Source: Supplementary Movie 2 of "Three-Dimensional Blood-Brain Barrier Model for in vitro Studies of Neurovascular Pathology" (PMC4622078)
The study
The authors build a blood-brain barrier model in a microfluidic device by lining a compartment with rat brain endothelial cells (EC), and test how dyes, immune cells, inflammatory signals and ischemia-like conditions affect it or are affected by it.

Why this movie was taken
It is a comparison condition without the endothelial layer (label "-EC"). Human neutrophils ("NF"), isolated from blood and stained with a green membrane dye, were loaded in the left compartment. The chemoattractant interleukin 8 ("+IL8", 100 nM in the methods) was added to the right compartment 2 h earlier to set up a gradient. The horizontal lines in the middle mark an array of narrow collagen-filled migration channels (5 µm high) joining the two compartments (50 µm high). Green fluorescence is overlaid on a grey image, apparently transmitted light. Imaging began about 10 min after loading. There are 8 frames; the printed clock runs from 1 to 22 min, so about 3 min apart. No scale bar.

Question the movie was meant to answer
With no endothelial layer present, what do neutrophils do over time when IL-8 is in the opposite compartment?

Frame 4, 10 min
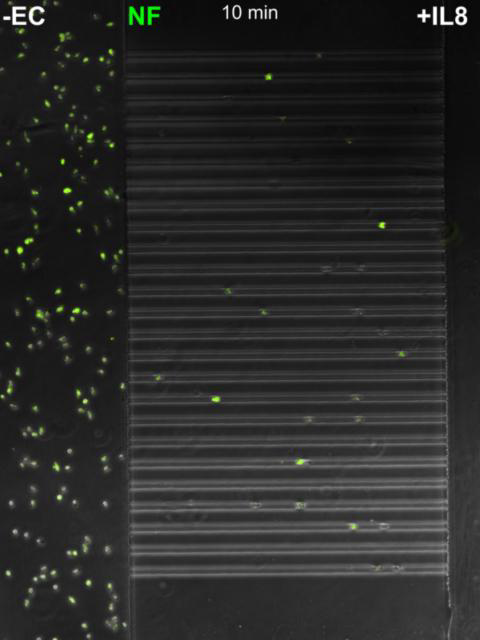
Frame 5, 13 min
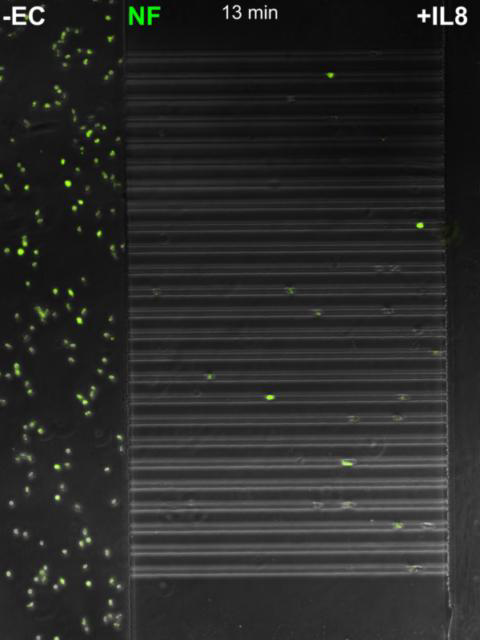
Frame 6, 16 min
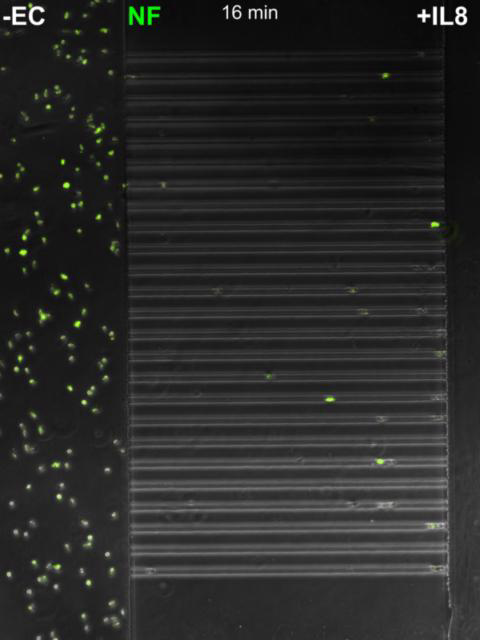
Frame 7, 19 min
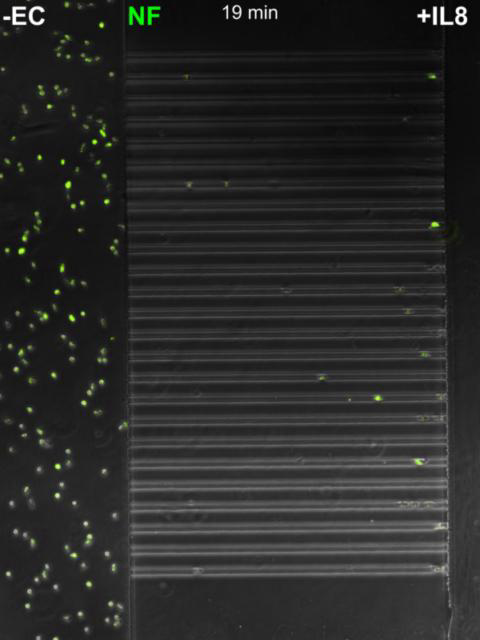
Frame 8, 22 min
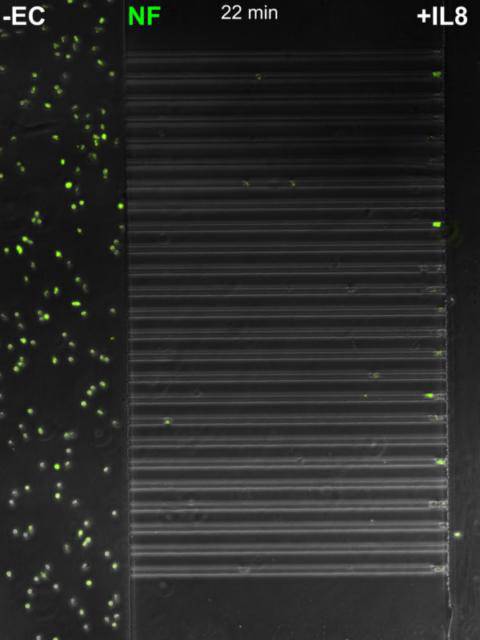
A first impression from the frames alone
Neutrophils reach the exit quickly but wait there, with very unequal dwell times. Cells that crossed most of the channel at about a sixth of its length per 3 min stop within the last few percent. The brightest leader of an upper-middle channel sits near 96-97% from 16 to 22 min, while two others have probably emerged by 22 min. Cells farther back keep moving fast in the same interval, so the arrest is local. Candidate causes are loss of wall and gel traction at the step from 5 to 50 µm, a gel meniscus or skin, a flattened IL-8 gradient, or receptor desensitisation near the source. An arrest imposed by loss of confinement would matter for how leukocytes leave tight passages.

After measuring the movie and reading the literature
Migrating white blood cells stall at channel mouth
Human neutrophils that ran through a narrow gel-filled channel toward IL-8 stopped with their front at the channel's open end in every one of the 8 channels where a cell had arrived by 16 min, while cells further back kept running; why they stop was not tested.

What makes the neutrophils stop cannot be tested here: there is one movie of one device, with no z-stack, no uniform IL-8 and no altered exit. What can be tested is whether they stop, and they do.

Drift is 0.25 px or less. Cells were linked by hand from automatic segments. In mid-channel a cell advances about 50 px per 3 min, a sixth of the channel. At the mouth, seven steps from four cells average -1.1 px. Between 16 and 22 min, cells further back moved 51 and 58 px per step while eight exit steps from six cells ranged from -16 to +4 px, so the stop is local.

In 8 of 8 lanes with a cell at the mouth by 16 min, a cell was still there at 22 min; identity is clear in three of them (lanes 8, 13, 14), and one lane (22) had probably lost a cell. By 22 min 18 of 25 lanes have a front within 10 px of the wall, 15 within 4 px, but several had just arrived. All 10 tracks predicted to be past the wall were held at or near it, six of them by a wide margin. Nothing shows beyond the wall until the last frame, when two cells do; the visible margin is narrow, so some exits may be unseen. One cell backs off about 16 px and returns. The first reader's observation therefore holds, except that 'very unequal' dwell rests on waits cut off by the end.

One result speaks against a stop imposed only at the mouth: in 13 of 13 testable tracks the step starting 60-100 px upstream is already shorter, by 12 px on average. Queueing may add to this. A gradient that flattens, or receptors saturated near 100 nM IL-8, would explain it, and the gradient would also be expected to end at the mouth. I put a physical edge (geometry or collagen) at 45% and the chemical explanation at 35%. That losing confinement by itself holds the cell is possible and unshown.

The three other movies show no neutrophil at the IL-8 exit in the frames viewed. The paper, with Figures 1 and 2 opened, reports massive migration and a mean speed, nothing about waiting; its Figure S4 was unavailable. The nearest opened paper, a review, describes retrotaxis of neutrophils in channels; a closer paper on arrest could not be opened. What is left as new is a small one: a stop at the exit into open space. Next: z-stacks at the mouth, uniform IL-8, and gel ending short of the exit.

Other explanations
1. Gradient ending or flattening at the mouth, or receptor saturation near 100 nM IL-8 (about 35%). For: upstream slowing in 13 of 13 tracks; IL-8 can drive movement both toward and away; one cell retreats and returns. Against: nothing decisive; the last stop is abrupt, but the gradient may end abruptly too. IL-8 was not imaged.
2. Queueing behind a stopped cell (about 8% as main cause). Explains followers in lanes 16, 17, 22 and some of the slowing; not the lone leaders of lanes 8 and 13.
3. Cells leave promptly and are lost to focus or the narrow right margin (about 5%). Cells in lanes 8 and 13 stay visible for three frames; but only about 30 px of the compartment is in view and a cell running 50 px per frame could cross it unseen, so unseen exits by other cells are not excluded.
4. Drift, display or repeated frames (about 2%): drift under 0.25 px, other cells move 51-58 px in the same intervals.
Remaining 5%: something else.

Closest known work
Nearest opened: PMC8653704 (review, passages read), which describes retrotaxis of human neutrophils in channels (Hamza 2014, PMC3928968, not opened) and cites PMC6258301 (Wang 2018, 'Progressive Mechanical Confinement of Chemotactic Neutrophils Induces Arrest, Oscillations, and Retrotaxis'; tried, not in the open collection). Same: arrest or reversal of chemotaxing neutrophils in channels. Differs: by its title Wang increases confinement, here it is lost.
PMC5789854 (mazes, passages read): many cells that enter do not reach the reservoir in 3 h (fMLF 13% in reservoirs, 22% in mazes), and IL-8 gives exploratory movement. No exit dwell in the passages seen.
PMC5507070 (passages): population recruitment plateaus after 1.5 h; no mouth arrest in passages seen.
PMC7220926 (passages), PMC10309577 (search terms absent), PMC12687775 (Naegleria escape at the channel end), PMC7849737: no exit arrest in what was read.
Left as new: only a frame-by-frame stop at the exit into an open compartment, in one movie.

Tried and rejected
The time-median background can hide parked cells, so the exits used cell-free frames 1-4 as background. Which lane-22 cell left could not be decided from green excess (35, 10, 28). Average steps from 25-60 px were not used to claim slowing because the wall truncates them. Micrometre conversion not made: the bar length is not stated in the movie. Dwell distribution not fitted: nearly all waits are censored. First version's claims corrected: the 18 lanes are occupied mouths, not held cells, and the sharp stop at the wall no longer counts against the gradient rival. Ten searches (21-23, 25-28, 35-37) found no paper on neutrophil dwell at an exit into open space.

